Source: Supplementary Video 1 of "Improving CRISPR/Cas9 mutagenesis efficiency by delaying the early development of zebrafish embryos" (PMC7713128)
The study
The authors look for ways to improve CRISPR/Cas9 mutagenesis in zebrafish, where the one-cell stage lasts only about 40 min. They test three treatments of newly fertilized eggs: rainbow trout ovarian fluid (RTOF), hydrogen sulfide (H2S) and low temperature.

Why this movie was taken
It compares early development of treated embryos with controls in E3 water (standard embryo medium). Embryos are wild type (AB line), with no fluorescent marker; images are greyscale, from a Cell-IQ automated system with a 4x objective, in 1-min cycles. The file joins several sections: RTOF versus E3, H2S (200 µM in the paper's time-lapse) versus E3, and 12 °C versus 28 °C, both in E3. In the sections seen, controls are left, treated embryos right, and two trials are stacked. Cold-treated embryos were held at 12 °C before imaging at 28 °C; in the 60-min section a label says they were 1h15min old when imaging started, and labels give time-lapse lengths of 3h20m and 3h1m. No running clock or scale bar is visible in the two frames checked.

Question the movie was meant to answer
Does each treatment affect the timing or appearance of early embryonic development, compared with controls?

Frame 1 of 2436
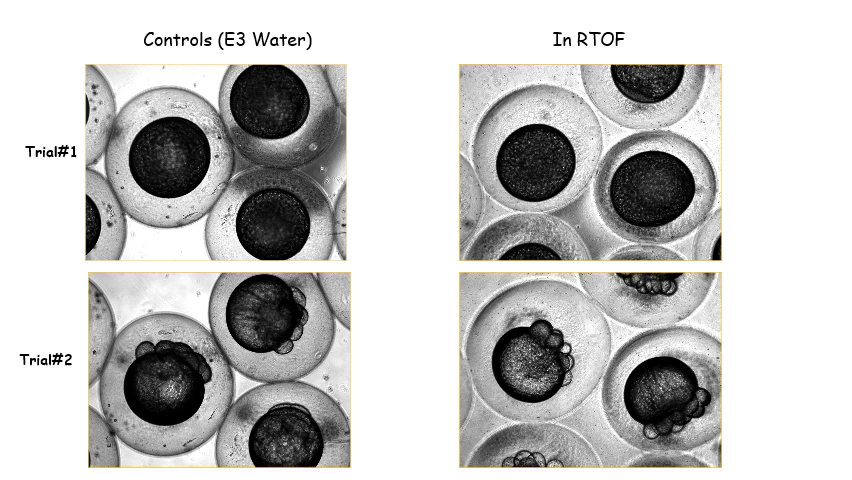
Each zebrafish egg is one large cell carrying its own yolk, inside a chorion. At activation, cortical granules release their contents and water enters, lifting the chorion; cytoplasm then streams to the animal pole and builds a blastodisc. At about 28 °C, this divides roughly every 15 min after a first cycle of about 40 min, running on maternal mRNA and protein. Cleavage is meroblastic: furrows cut the blastodisc but not the yolk. That long first cycle is the window in which Cas9 can edit before its cuts become mosaic, so the experiment asks whether RTOF, the trout ovarian fluid, alters the timing or form of these divisions.

All the eggs have already activated, since wide perivitelline spaces surround them in both E3 and RTOF. In trial 1 the yolky eggs show no blastomeres or clear blastodisc in either medium; they are probably at the one-cell stage, though a cap facing toward or away from the lens would be hidden against the opaque yolk. In trial 2, rounded blastomeres sit on an undivided yolk in both groups, with about four or five in profile, suggesting roughly the 8- to 16-cell stage. The trials therefore start at different ages, so timing should be compared within each pair. No treatment difference is evident yet.

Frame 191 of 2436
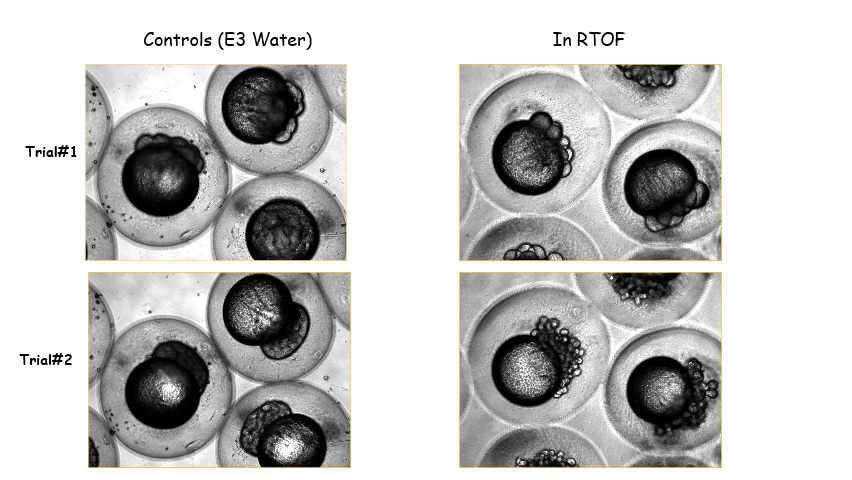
The trial 1 embryos complete the long first cycle and begin rapid cleavage on the same schedule in both media. Cytoplasm gathers into a blastodisc, which bulges from the yolk before contractile furrows split it; first furrows appear at nearly the same time in E3 and RTOF, then four-lobed and finally about 8-cell forms follow together. RTOF therefore causes no obvious delay here.

In trial 2 the form now differs. E3 blastomeres alternate between lobed and smooth outlines as they round up and relax with successive divisions, and one control even carries a few separate round cells at its margin, but the controls then pack into a smooth-edged mound. RTOF blastomeres also get smaller yet stay round and apart, like loose grapes, in every phase. Mitotic rounding alone is therefore unlikely; weaker cell-cell adhesion is plausible. Trout ovarian fluid is about 290 mOsm/L and pH 8 in other work [PMC8430650], far saltier than egg water, so osmotic stress or altered cadherin contacts could contribute, but the movie cannot test either.

Trial 1 ends almost exactly where trial 2 opened, with the same embryo postures and chorion marks in both media, so both almost certainly show the same embryos at successive ages rather than independent trials.

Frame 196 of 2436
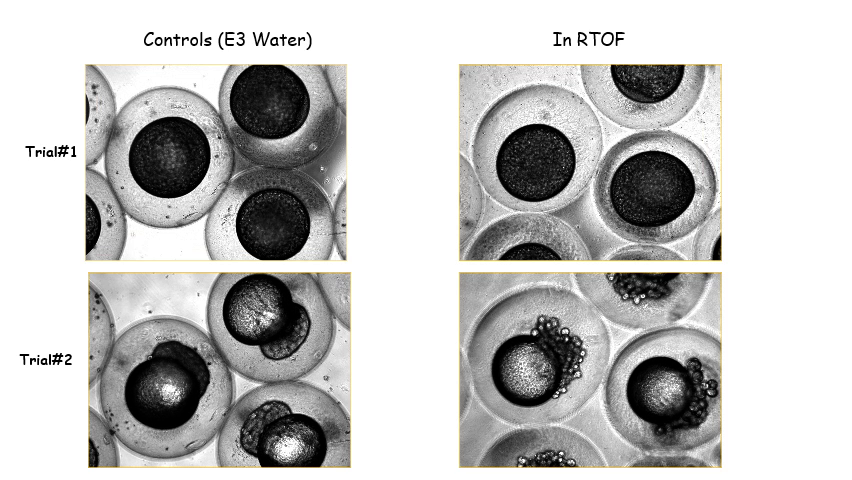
The trial 1 embryos have not reversed cleavage. Blastomeres in both media could not all fuse back into uncleaved eggs within a few cycles, so this sequence has restarted while trial 2 continues. The reset shows the same clutch before division, in both E3 and RTOF.

Set against their 8-cell-like form, these eggs show what the first cycle accomplishes. The dark yolky sphere is slightly larger and uniformly granular, probably because much of the cytoplasm is still interspersed with yolk and has yet to stream to the animal pole. Several chorions are also a little smaller, most clearly in RTOF, which fits continuing perivitelline swelling by water uptake; trout fluid evidently does not block that early activation response.

In trial 2, stage and form barely change: E3 blastomeres remain a compact mound and RTOF blastomeres a loose cluster. The contrast therefore persists, but this interval adds no timing information.

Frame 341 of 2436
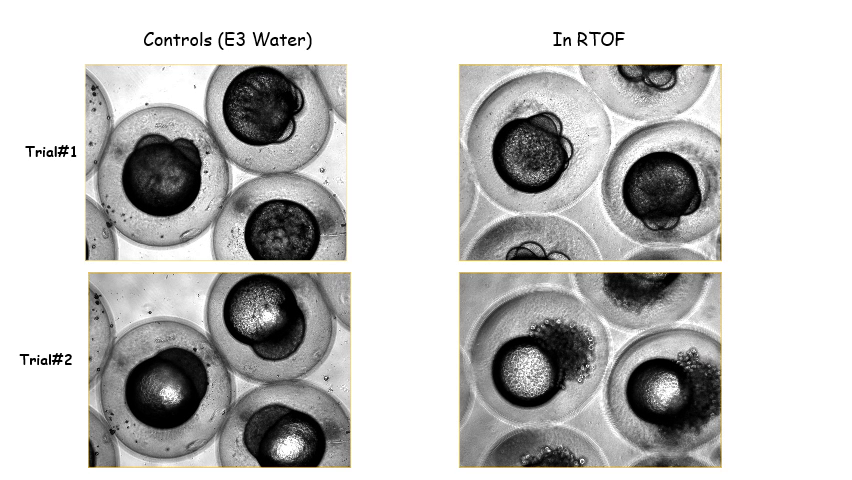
The trial 1 embryos pass from one cell to cleavage again because the same recording is being replayed, frame for frame, so this run adds no second test of timing. It does show the sequence once more: cytoplasm separates from yolk into a low cap, the cap then changes little, and rounded blastomeres emerge quickly, at nearly the same time in E3 and RTOF. Probably the spindle must finish chromosome separation before an actomyosin furrow cuts the blastodisc. Two to three lobes show in profile, roughly the 4-cell stage. The chorions first expand, then hold their size, so water uptake is largely complete before these cleavages.

Trial 2 supplies the new information. E3 blastomeres become too small and closely joined to resolve, forming a smooth blastoderm. RTOF cells also keep getting smaller, so division continues; their cluster is dense inside, but its margin still sheds its outline into loose, round cells. The early RTOF blastomeres stood no further apart than E3 ones at the same stage, so the defect probably concerns later cohesion, not the cleavage clock.

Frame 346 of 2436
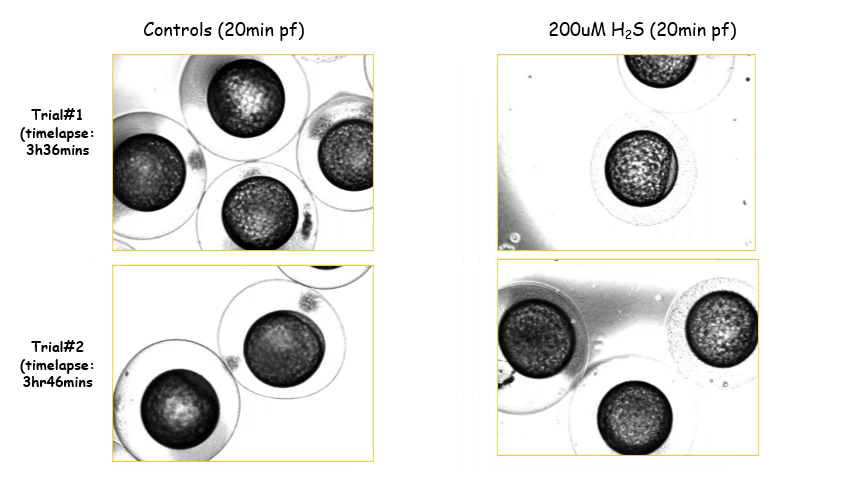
The movie now turns to new embryos, in E3 or 200 µM H2S, labelled 20 min post-fertilization. That is about halfway through the usual first cycle, and none shows a cleavage furrow. Cytoplasm is just beginning to separate from yolk: one H2S egg already carries a thin, clear crescent at its edge, and one trial 2 control has a hint of one. Streaming to the animal pole has therefore started in at least one treated egg; in the others, the cap may be absent or hidden by the yolk.

All the eggs have lifted their chorions, so H2S did not prevent activation. The trial 1 H2S egg has a narrower perivitelline space than the controls, but another treated egg matches them, so a swelling effect is uncertain.

H2S is known to inhibit mitochondrial cytochrome c oxidase, and oxygen-deprived zebrafish embryos can reversibly halt their cell cycle. If this dose limits ATP similarly, the first furrow should come late; this opening cannot yet show that.

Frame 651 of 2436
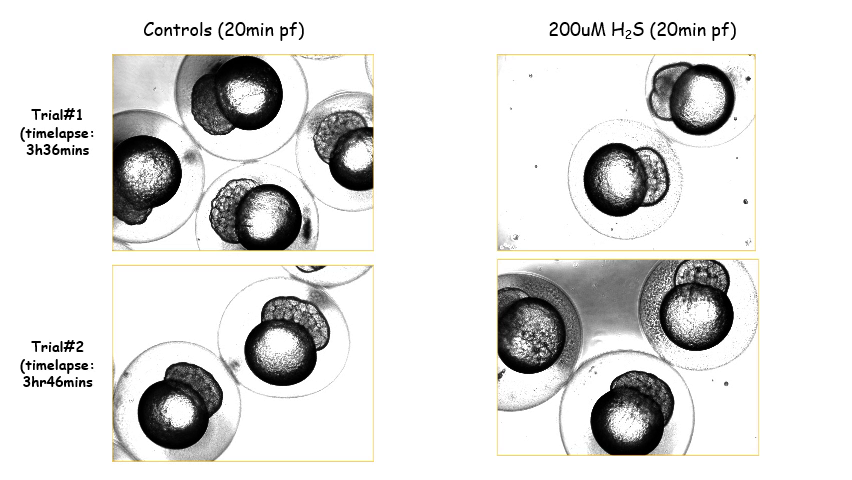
Most H2S embryos pass from one cell to a mound of blastomeres at close to the controls' pace, so this dose does not halt the cell cycle. The central trial 1 treated egg raises a cap as tall as its controls', but its first furrow comes several minutes after theirs, roughly 4-10 min if the labelled time spans the section evenly. It reaches four and then eight cells about as far behind or closer, so the delay does not grow. A brief ATP limitation would fit, but so would ordinary spread between eggs or a furrow first hidden by orientation. In both groups, streaks cross the yolk while the cap grows and the yolk centre clears, consistent with cytoplasm streaming to the animal pole.

Successive cleavages subdivide the cap without much growth; the row of round lobes then becomes a taller, smoother mound, probably as cells adhere and divisions begin stacking them in layers. Unlike the loose RTOF cluster, the treated mounds stay cohesive.

One treated trial 1 embryo lags, with an undivided-looking cap, then only a few large lobes while its neighbour has many cells. It could be H2S-delayed, abnormal or unfertilized; one embryo cannot decide. Another treated embryo's late-appearing cap was probably hidden by orientation, since it already carries many cells.

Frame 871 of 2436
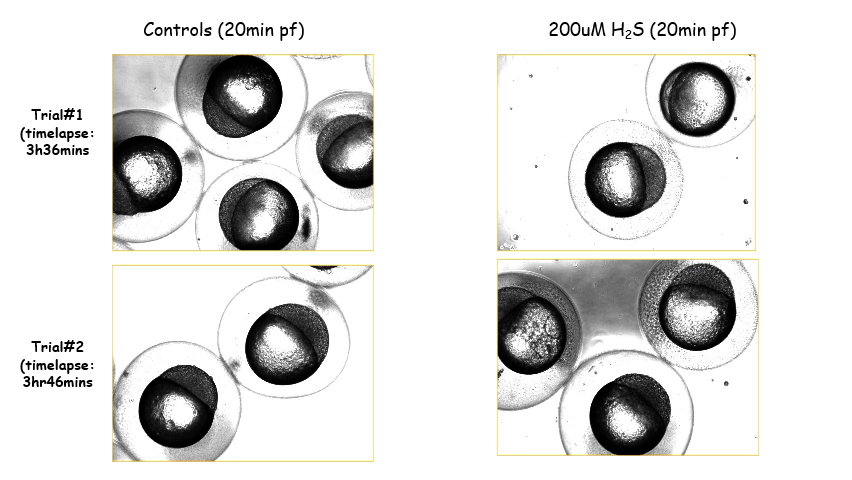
The blastoderms pass from heaped mounds of cells to compact caps that merge with the yolk's outline, reaching roughly the oblong-to-sphere stage in both media. Cleavage keeps partitioning the same cytoplasm, so the blastomeres shrink until individual cells barely resolve and the cap darkens, probably because more cell boundaries scatter light. The lobed margin smooths early; the cap then settles gradually as its contact with the yolk broadens. Adhesion and surface tension, including that of the enveloping layer, probably drive this rounding.

In other work, cell cycles lengthen and zygotic transcription starts around this period, but neither can be read here. Most H2S embryos match their controls in form and approximate timing.

The lagging H2S embryo does not catch up. It keeps a few large lobes while its neighbour forms a blastoderm, then its cap smooths and sinks to a thin crescent. Such regression favours an unfertilized or failing egg over simple delay, though one case cannot implicate H2S.

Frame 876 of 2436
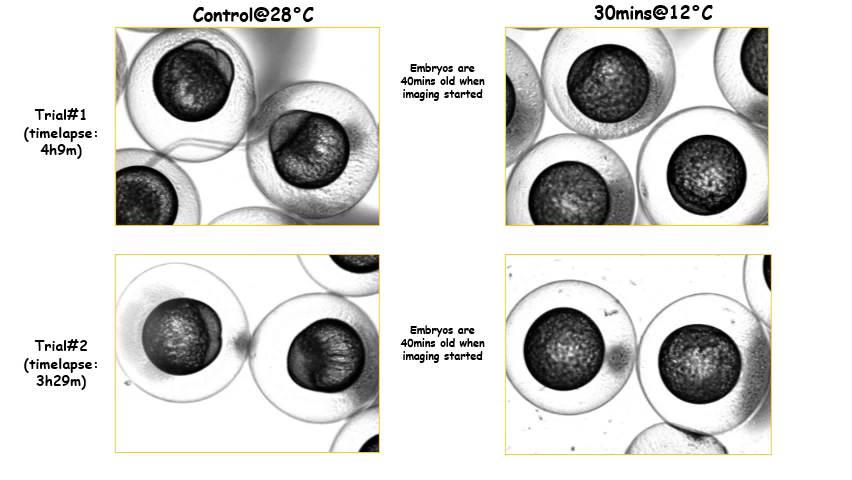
The cold-held embryos appear to be still early in the first cell cycle while their 28 °C controls are at or near first cleavage. These are new fish, labelled 40 min old at the start, with 30 min of that spent at 12 °C. Among the controls, one trial 1 embryo already has a two-lobed cap, so a furrow has probably formed, and others have tall caps. Streaks run through one trial 2 yolk toward its cap, a sign of cytoplasm streaming.

The cold-held eggs remain almost round and evenly granular, with at most a faint clear crescent in one or two, so most cytoplasm probably still lies among the yolk. Orientation could hide a cap in one egg, but hardly in all of them. Cooling slows cell-cycle enzymes and actomyosin contraction and can destabilize microtubules; any of these could hold back streaming and mitosis. Their chorions are fully lifted, so activation succeeded. Whether this is a reversible pause depends on cleavage after rewarming.

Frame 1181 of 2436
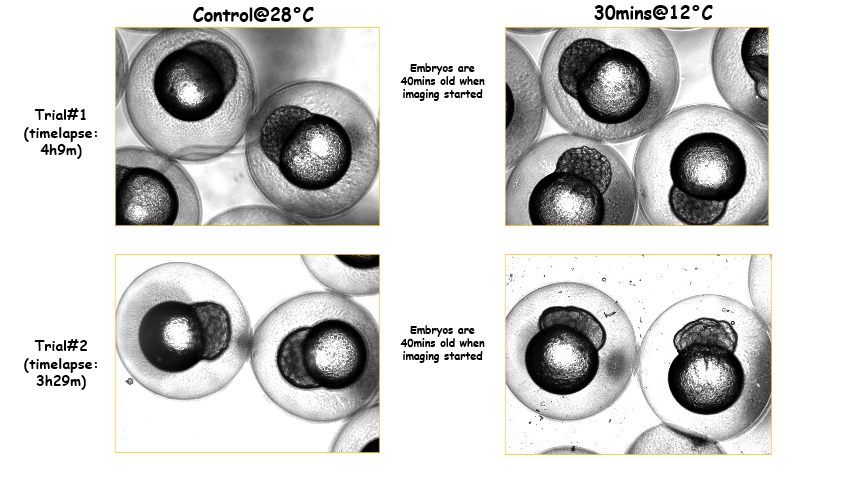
Cold has paused the first cycle reversibly: all the central cold-held embryos restart at 28 °C and cleave. Clear cytoplasm gathers into a cap before furrows split it, so streaming resumes ahead of division; one trial 2 egg keeps an undivided-looking peak for some time before lobing. Yolk streaks then appear, and the yolk centre clears as in controls. Rewarming probably restores Cdk1 cycling, microtubules and actomyosin together.

The controls cleave at or within several minutes of the start. If each trial's labelled time spans its own footage, the trial 1 cold-held eggs furrow about 20-30 min in and one trial 2 egg at about 30 min, close to the time spent in the cold. The other trial 2 egg shows several lobes only by about 50 min, though an end-on view could hide its first furrow.

All then subdivide into many-celled mounds, probably one or two cycles behind their controls, which suggests lost time rather than permanently slow cleavage. The trial 2 embryos carry larger, uneven lobes, but their controls are coarser too, since less time has passed in that recording; these lobes are not evidence of failed furrows. Small marginal blebs in one treated egg are less easily explained.

The hold thus prolongs the one-cell window for Cas9, although cold may also slow the enzyme; editing is not visible here.

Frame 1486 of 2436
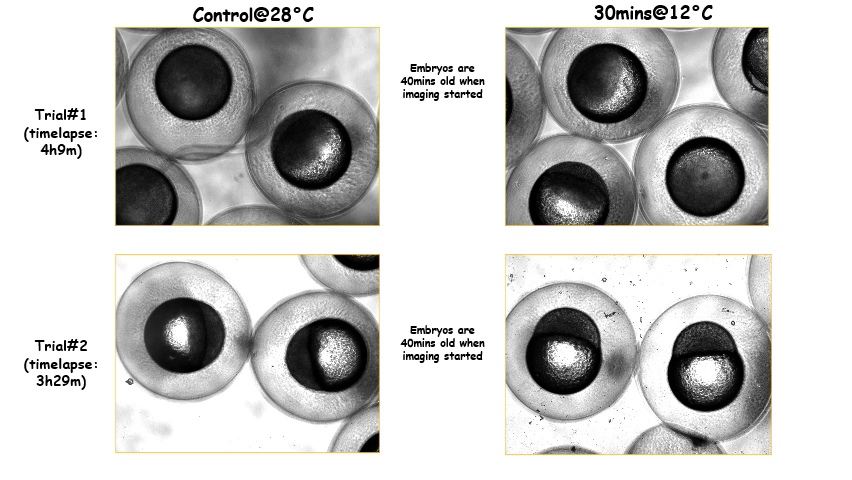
The cold-held embryos complete the cleavage program and build cohesive blastoderms, so the 30-min hold mainly costs time. In trial 1, treated mounds turn from pebbly to smooth, then flatten into a rounder egg just behind their controls, with no obvious widening of the lag; that recording then stops and holds its last image. Trial 2 is younger at the same moment because it plays more slowly through its labelled time. Its treated caps still pinch at the yolk junction at the end, much as its control caps did roughly half an hour earlier, so the lag there is also about the length of the hold. The large lobes subdivide into fine cells and the marginal blebs disappear, so neither predicts lasting failure.

As cells shrink and adhere, surface tension probably rounds the cap and broadens its yolk contact. Several trial 1 embryos in both groups now look like uniformly dark discs; the rounder embryos probably rolled, bringing the blastoderm into line with the yolk along the light path. They have probably reached sphere stage or a little beyond; dome formation cannot be confirmed.

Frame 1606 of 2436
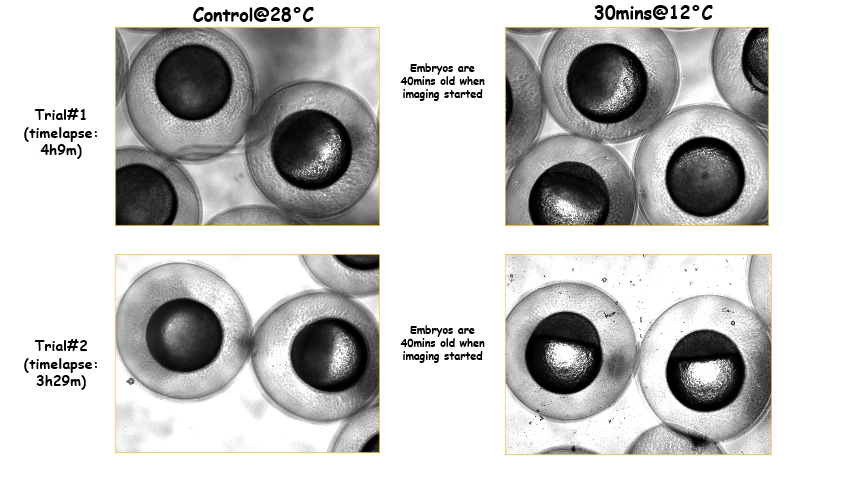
The cold-held trial 2 embryos now pass through the remodelling their controls went through earlier: the pinch between blastoderm and yolk disappears, and the tall cap settles until its side continues the yolk's curve, bringing them to roughly the oblong stage. The yolk surface beneath, which bulged into the cap, becomes nearly flat. Cell cohesion and surface tension probably drive this rounding, so those mechanics recover from cold along with cleavage.

The treated embryos end about where their controls stood at the start of this interval. If the labelled 3h29m spans this section evenly, that is a lag of about half an hour, close to the 30-min hold, which favours a paused clock over lasting damage.

The controls become nearly spherical, consistent with sphere stage. One blastoderm's edge fades and its yolk dims, probably because the embryo rolls, so this is not evidence of epiboly. Trial 1 appears frozen and adds no developmental information.

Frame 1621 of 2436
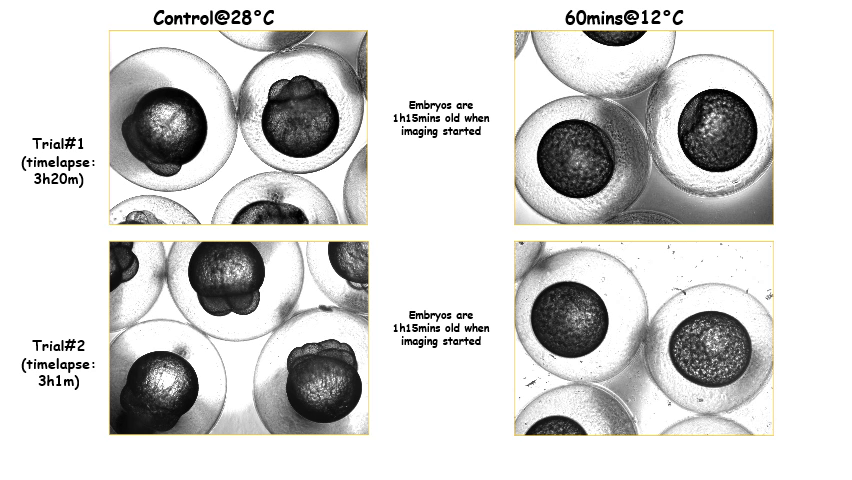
The cold-held eggs appear to have spent an hour with the first cell cycle almost stopped. These are new embryos, labelled 1h15min old, with 60 min at 12 °C leaving only about 15 min of warm development. That matches their form: yolk granules still spread through nearly round, uncleaved eggs. Both central trial 1 eggs show a crescent-like cap, probably early blastodisc cytoplasm seen obliquely, while trial 2 shows no clear cap. Some streaming may therefore continue in the cold or have restarted on warming.

The 28 °C controls have reached about the 8-cell stage, as expected for their age. One trial 2 blastodisc shows two rows of blastomeres with about four in front; another shows two lobes, as the same array would end-on. Successive spindles turning through right angles build this pattern in zebrafish.

Activation succeeded, since the chorions are lifted, but only cleavage after rewarming can show whether the longer pause is reversible. The apparent return of 30-min trial 2 embryos to one cell was a replay.

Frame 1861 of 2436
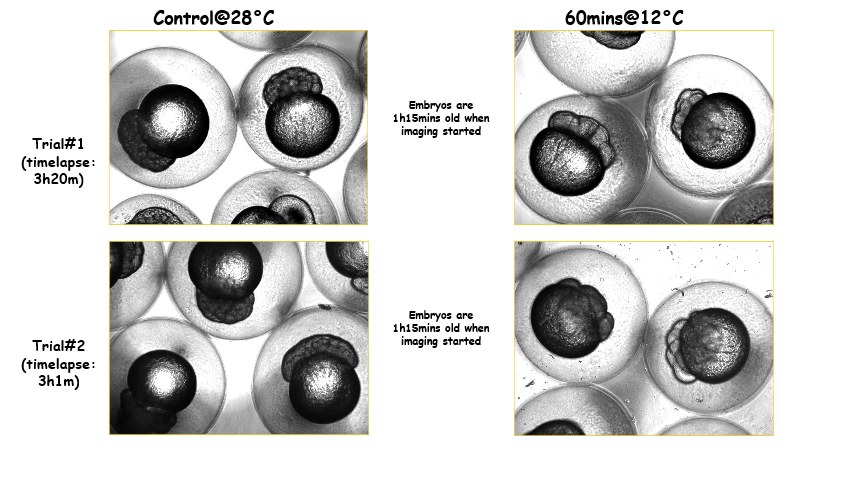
The cold-held embryos show that even an hour near standstill is reversible: all four central eggs restart at 28 °C and cleave. Cytoplasm gathers into clear caps while streaks cross the yolk, visibly within about 10 min in trial 1, then furrows divide the caps into rounded blastomeres. If each trial's labelled time spans its own footage, one egg in each trial shows its first furrow about 26-28 min into imaging. The other egg in each trial lobes somewhat later, perhaps because its first furrow was seen end-on. Adding the 15 min of warm development before imaging gives 41-43 min, close to a normal first cycle, as if the hour at 12 °C scarcely counted.

By now the treated embryos show rows of lobes, roughly the 8- to 16-cell stage, near where their controls began. The interval is about an hour, so the lag again roughly equals the hold. That supports a paused clock whose machinery restarts on warming.

The controls meanwhile subdivide into pebbly, many-celled mounds. One partly visible trial 1 control instead turns a single clear, smooth lobe into view beside its yolk and keeps it undivided, so occasional failing or unfertilized eggs probably occur without treatment, which further weakens H2S as the cause of the earlier laggard.

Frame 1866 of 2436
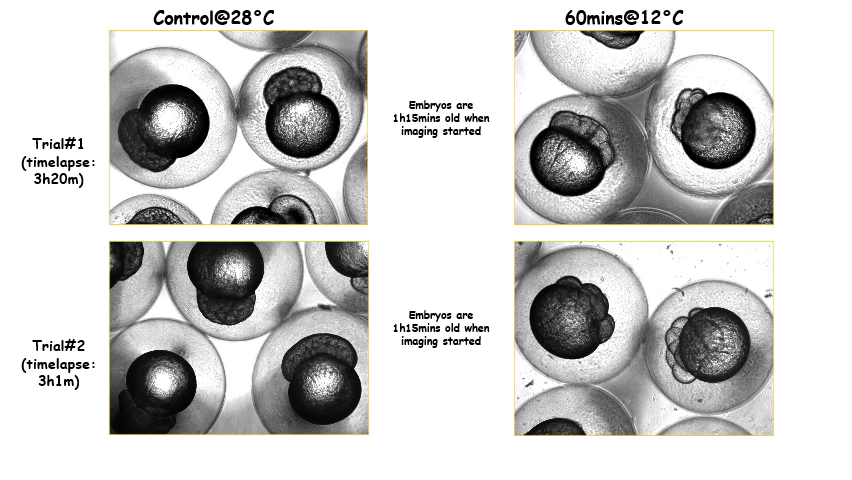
The cold-held trial 2 embryos hold their stage over the minute or so that passes here. Their blastomeres look fuller, with sharper notches and two overlapping rows easier to see, but the trial 2 controls and the debris outside the embryos sharpen at the same moment, so this is a change of focus, not cells rounding around a division. The clearer view still helps: it confirms several distinct blastomeres in each treated embryo, in two rows in one of them, consistent with the 8- to 16-cell stage. A lobe at the yolk margin of the other embryo was already present and should not be counted as a new cell.

Neither contraction nor a cell-cycle phase can therefore be read from this step; cortical contractility is shown instead by the furrows already cut since rewarming. The cold-held trial 1 embryos and all the controls also keep their stage, so the estimated lag stands.

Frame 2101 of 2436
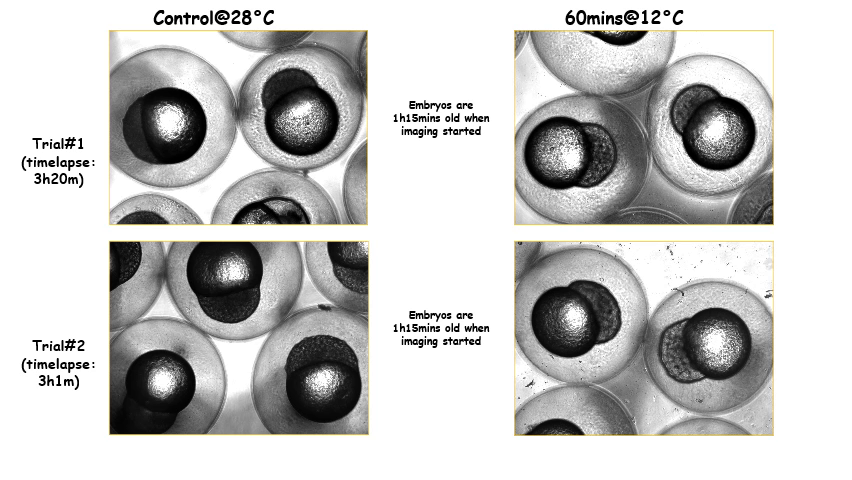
The cold-held embryos build blastoderms at a near-normal pace. Over roughly an hour, if the labelled time spans the section evenly, their rows of large blastomeres become domed mounds of many small cells. In trial 1, the treated outlines smooth, lobe again, then stay rounded. This fits blastomeres relaxing and rounding up with successive divisions until cells become too small and cohesive to indent the margin, though turning embryos contribute. Streaks cross the treated yolks while the caps deepen, then fade as the yolk centre clears, so cytoplasm probably keeps streaming in during cleavage.

Treated trial 1 mounds now resemble their controls at the start of this interval; trial 2 is similar or slightly coarser. The lag is still about an hour, so cold appears to have delayed the clock without slowing later cycles.

The controls' cells become finer and their caps darker, approaching the high stage. The abnormal trial 1 control never subdivides visibly and its lobe flattens, much like the H2S laggard.

